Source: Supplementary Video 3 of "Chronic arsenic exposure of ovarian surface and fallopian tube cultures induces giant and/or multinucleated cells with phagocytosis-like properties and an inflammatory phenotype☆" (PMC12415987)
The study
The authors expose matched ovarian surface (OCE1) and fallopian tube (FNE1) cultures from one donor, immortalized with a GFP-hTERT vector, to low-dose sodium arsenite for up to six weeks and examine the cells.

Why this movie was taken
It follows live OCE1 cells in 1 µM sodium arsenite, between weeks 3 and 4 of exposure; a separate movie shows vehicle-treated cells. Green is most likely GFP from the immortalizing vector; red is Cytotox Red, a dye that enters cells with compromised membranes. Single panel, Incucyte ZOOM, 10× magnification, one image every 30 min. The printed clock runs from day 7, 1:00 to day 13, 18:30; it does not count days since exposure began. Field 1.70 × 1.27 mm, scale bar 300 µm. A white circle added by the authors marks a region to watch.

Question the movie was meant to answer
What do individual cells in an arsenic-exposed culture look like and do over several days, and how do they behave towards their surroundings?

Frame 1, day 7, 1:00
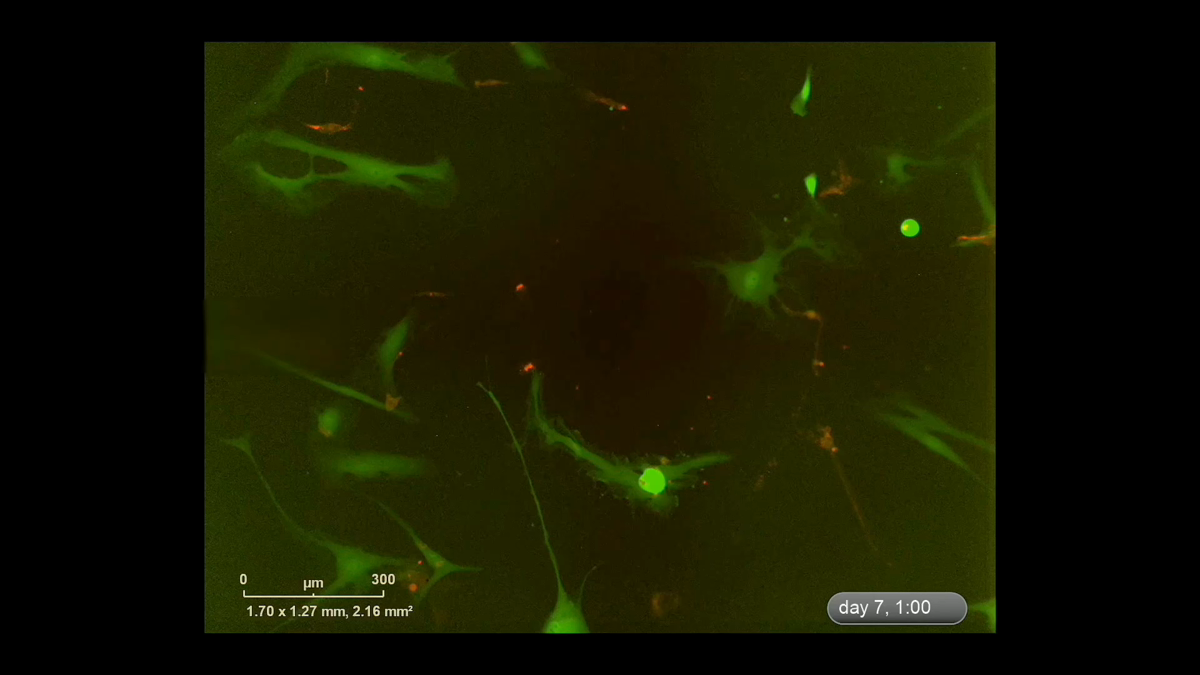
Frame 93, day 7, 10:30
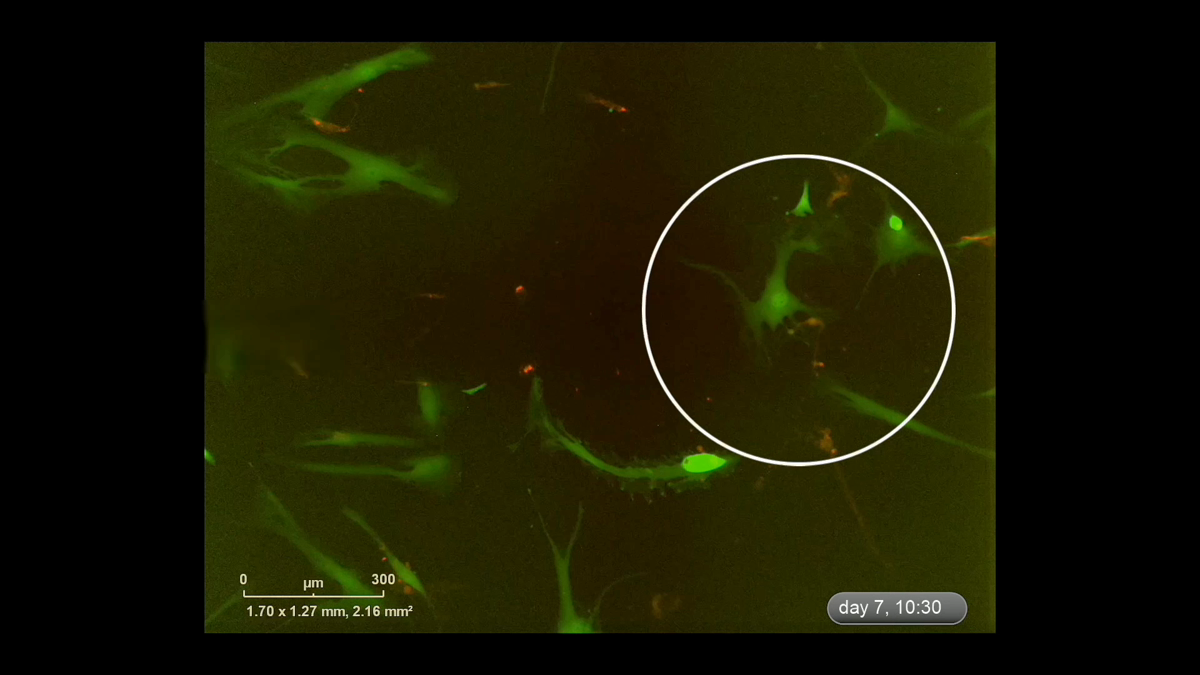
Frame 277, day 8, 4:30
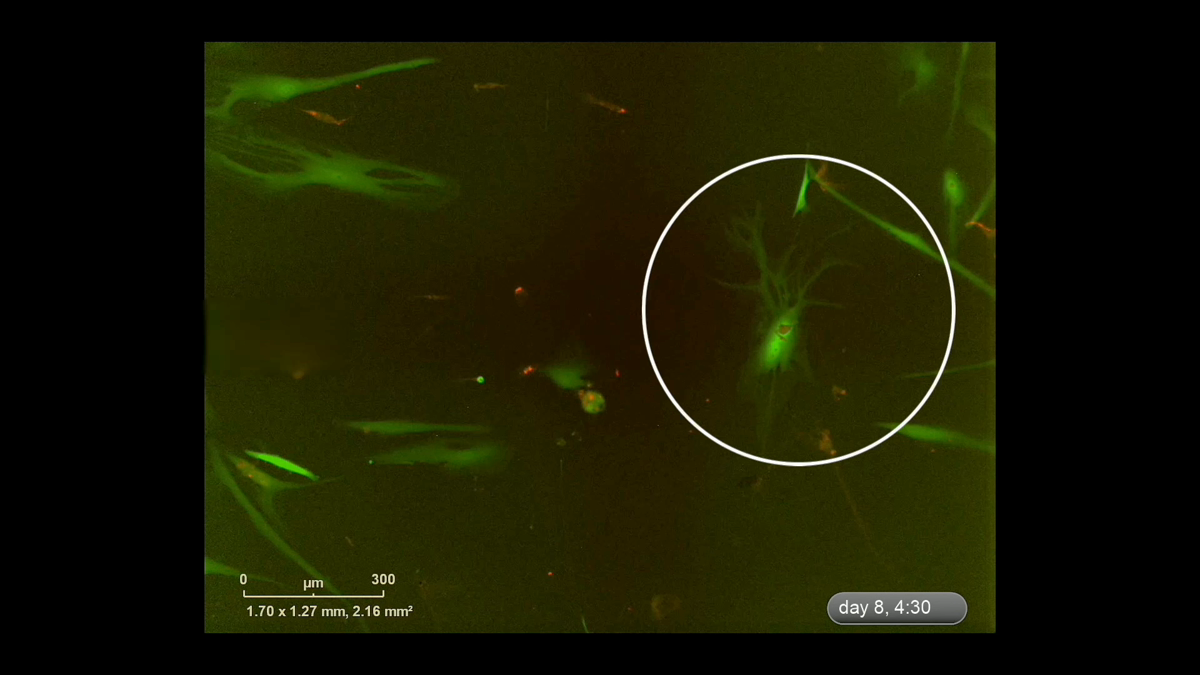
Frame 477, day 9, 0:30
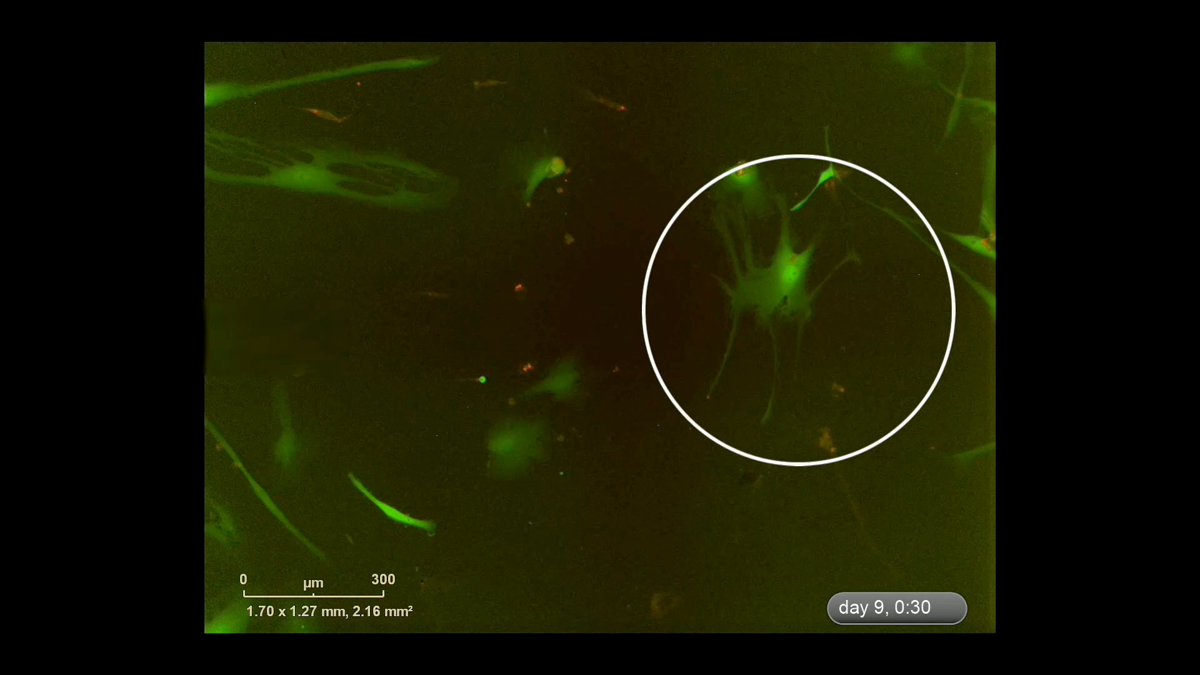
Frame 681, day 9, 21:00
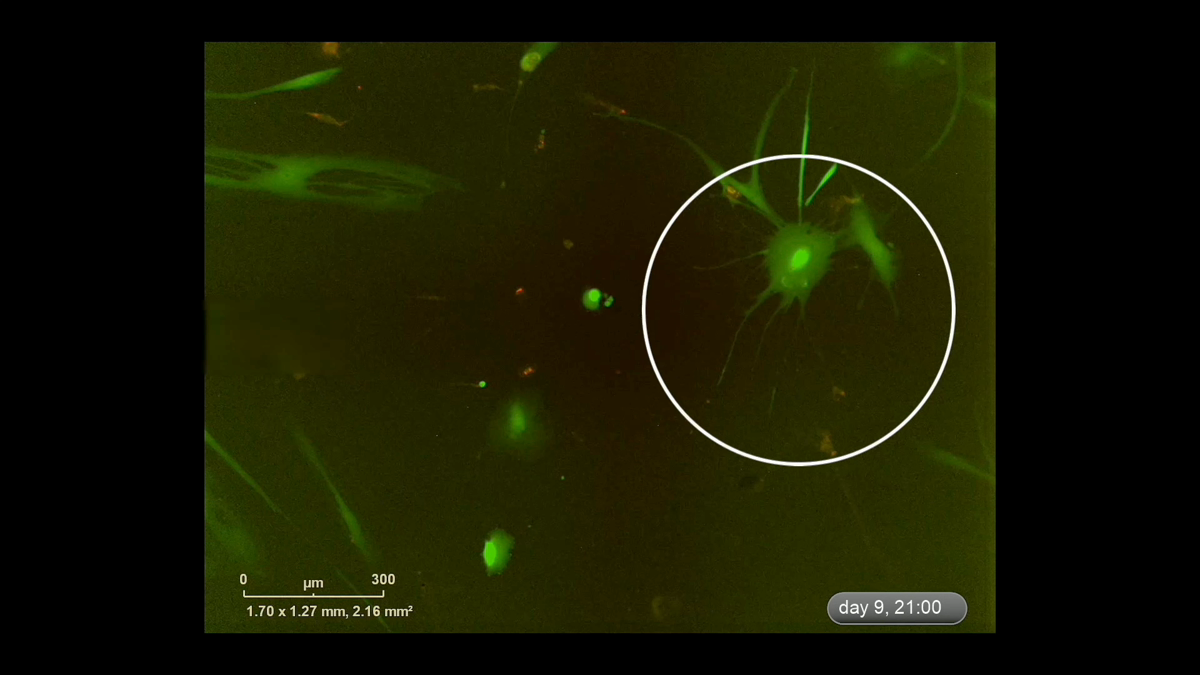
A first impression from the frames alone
One sphere becomes a spread cell plus a ball that stays round for about 10 h: delayed daughter spreading, or release of a cell from inside another. Seen: a single GFP-positive sphere with one Cytotox Red-positive spot becomes two-lobed at about 2:00. One part spreads within about an hour. The other sits on it as a smaller bright ball until about 12:00, then spreads as a separate cell by 15:00. The dye spot stays with the ball. Known: daughters of a normal division usually re-spread at similar times, and living cells enclosed in others (entosis) can be released alive. Inference: either the division gave all the cargo to one daughter, which was slow to re-attach, or an outer cell spread and exposed an inner one. My notes treated it only as probable division. Against cell-in-cell: only one sphere outline is resolved at the start, and no enclosing vacuole is seen.

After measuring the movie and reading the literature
One daughter cell settles nine hours late
A large round cell most likely divided in two: one half flattened within an hour while the other stayed a ball on or against it for about nine hours before flattening too, which was seen once and has no proven cause.

First, what could not be tested. The movie has no DNA label, so chromosome separation is not visible; the sphere is already round in the first image; and no other arsenite movie gave a division that could be scored.

The event itself is real. A smooth bright sphere about 36-38 µm wide, with one dye-positive spot, becomes two lobes at 2:00. One lobe is flattening by 2:30. The other stays a compact ball about 30 µm wide, on or against its partner, until 10:30, then elongates, flattens at 12:00 and moves off as its own cell. The gap is about nine hours. The spot goes with the ball and is clear for the first few hours; it then fades into colour bleed-through. A hole with a faint red rim in the later cell suggests, but does not prove, that the cargo persisted.

Division is the best reading, at about 85%. The two-lobed stage looks like vehicle divisions, and the ball has about half the sphere's volume. A second sphere in the same movie helps: there one flat cell with a single outline was filmed rounding up, and it also gave a spread cell with a half-volume ball, which settled after 1-1.5 h. It is not a perfect control, because a small extra body also appeared and its fate is unclear. Release of a hidden inner cell remains possible at about 8%.

The long delay was seen in 1 of 2 split events here and in 0 of 23 vehicle divisions, where compact bodies were gone in 0.5-3 h, apart from one pair that stayed round together to about 4 h. Those 23 were chosen by eye, with a 5 h window and imperfect tracking. Round bodies lasting 4-13 h do occur in vehicle; they were not traced to divisions. So rarity is suggested, not established.

The cause is unknown. Sitting on the sister might delay spreading, but the measured contact did not drop before the ball flattened. Cargo is present in the late case alone, and cell size differs from vehicle. An arsenite effect is untested.

The paper does not report the event in the text read, Figs 1 and 2 or the supplementary figure legends; Figs 3-7 and the tables were not opened. The nearest paper opened follows daughters that invade sisters or neighbours after mitosis; single-phagosome inheritance is also known. What is left is one long delay, worth counting with a DNA label in both conditions.

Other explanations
1. Release of a live inner cell from a cell-in-cell (about 8%). For: ball on a spread cell; inner cells are reported to escape alive. Against: side-by-side lobes at frame 10; no vacuole or crescent; matching second event from one flat cell. A 30 µm cell inside a 38 µm sphere could be hidden by the uniform bright GFP, and half volume does not exclude it.
2. Division, then one daughter partly enveloped by the other (about 4%). For: sister fluorescence in 0.75-1.0 of directions around the ball; one daughter invading the other is in print. Against: sharp bright ball outline. Widefield 10x cannot exclude a partial cup.
3. Two loose cells landing together (about 2%). For: loose spheres are common at the start of vehicle Video 4. Against: one smooth outline, two half-volume products; neighbours here are already spread.
4. Artefact (under 1%): repeated frames and stage jitter cannot produce two lasting cells.

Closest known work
NEAREST: PMC5505699 (opened): live imaging of mitotic entosis, including one daughter invading the other, and reduced post-mitotic spreading when Rap1 is inhibited. Same: a rounded daughter against its sister after division. Differs: cells there are internalised; here the ball stays visible and spreads free. Left as new: one example of a roughly 9 h gap between sisters, in arsenite-exposed ovarian surface cells.
PMC2535564 (opened): all-or-none cargo inheritance when cargo sits in one phagosome. Same: visible cargo in one daughter. Differs: macrophage-like cells with yeast or beads; passages read give no sister spreading lag.
PMC7563411 (opened): review, live inner cells can leave the host; bears on rival 1.
PMC6420791 (opened): chronic 0.5 µM arsenite delays exit from nocodazole arrest. Population data, no daughter spreading.
PMC1570045 and PMC4089188 (abstract openings only): arsenite mitotic arrest; asymmetric budding of giant cells, which fits a half-volume product poorly.

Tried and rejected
Earlier idea that the ball spread because it slid off its sister: withdrawn, since annulus coverage did not fall before flattening. Cell-in-cell from the start: not favoured, not excluded.
Limits that count against the reading: the 23 vehicle divisions were chosen by eye after the automatic finder gave false hits, so the sample may favour tidy divisions; tracking drifts in crowding, several pairs left view, and the scoring window was 5 h, so long lags could be missed. Vehicle spheres were much smaller (median 18 µm, largest candidate 31 µm), so size and treatment are confounded.
Vehicle frame 289 cluster: a large cell meeting a small one, not a clean division. The requested close-up of vehicle #24 showed another division (#61-like coordinates, a quick ordinary split), so #24 itself was not checked. In vehicle, 10 round-body tracks lasted 4 h or more (up to 13 h), so long-lived round bodies do exist there; most look like single small cells, but I did not trace each to a division. First segmentation gave no output and was redone.

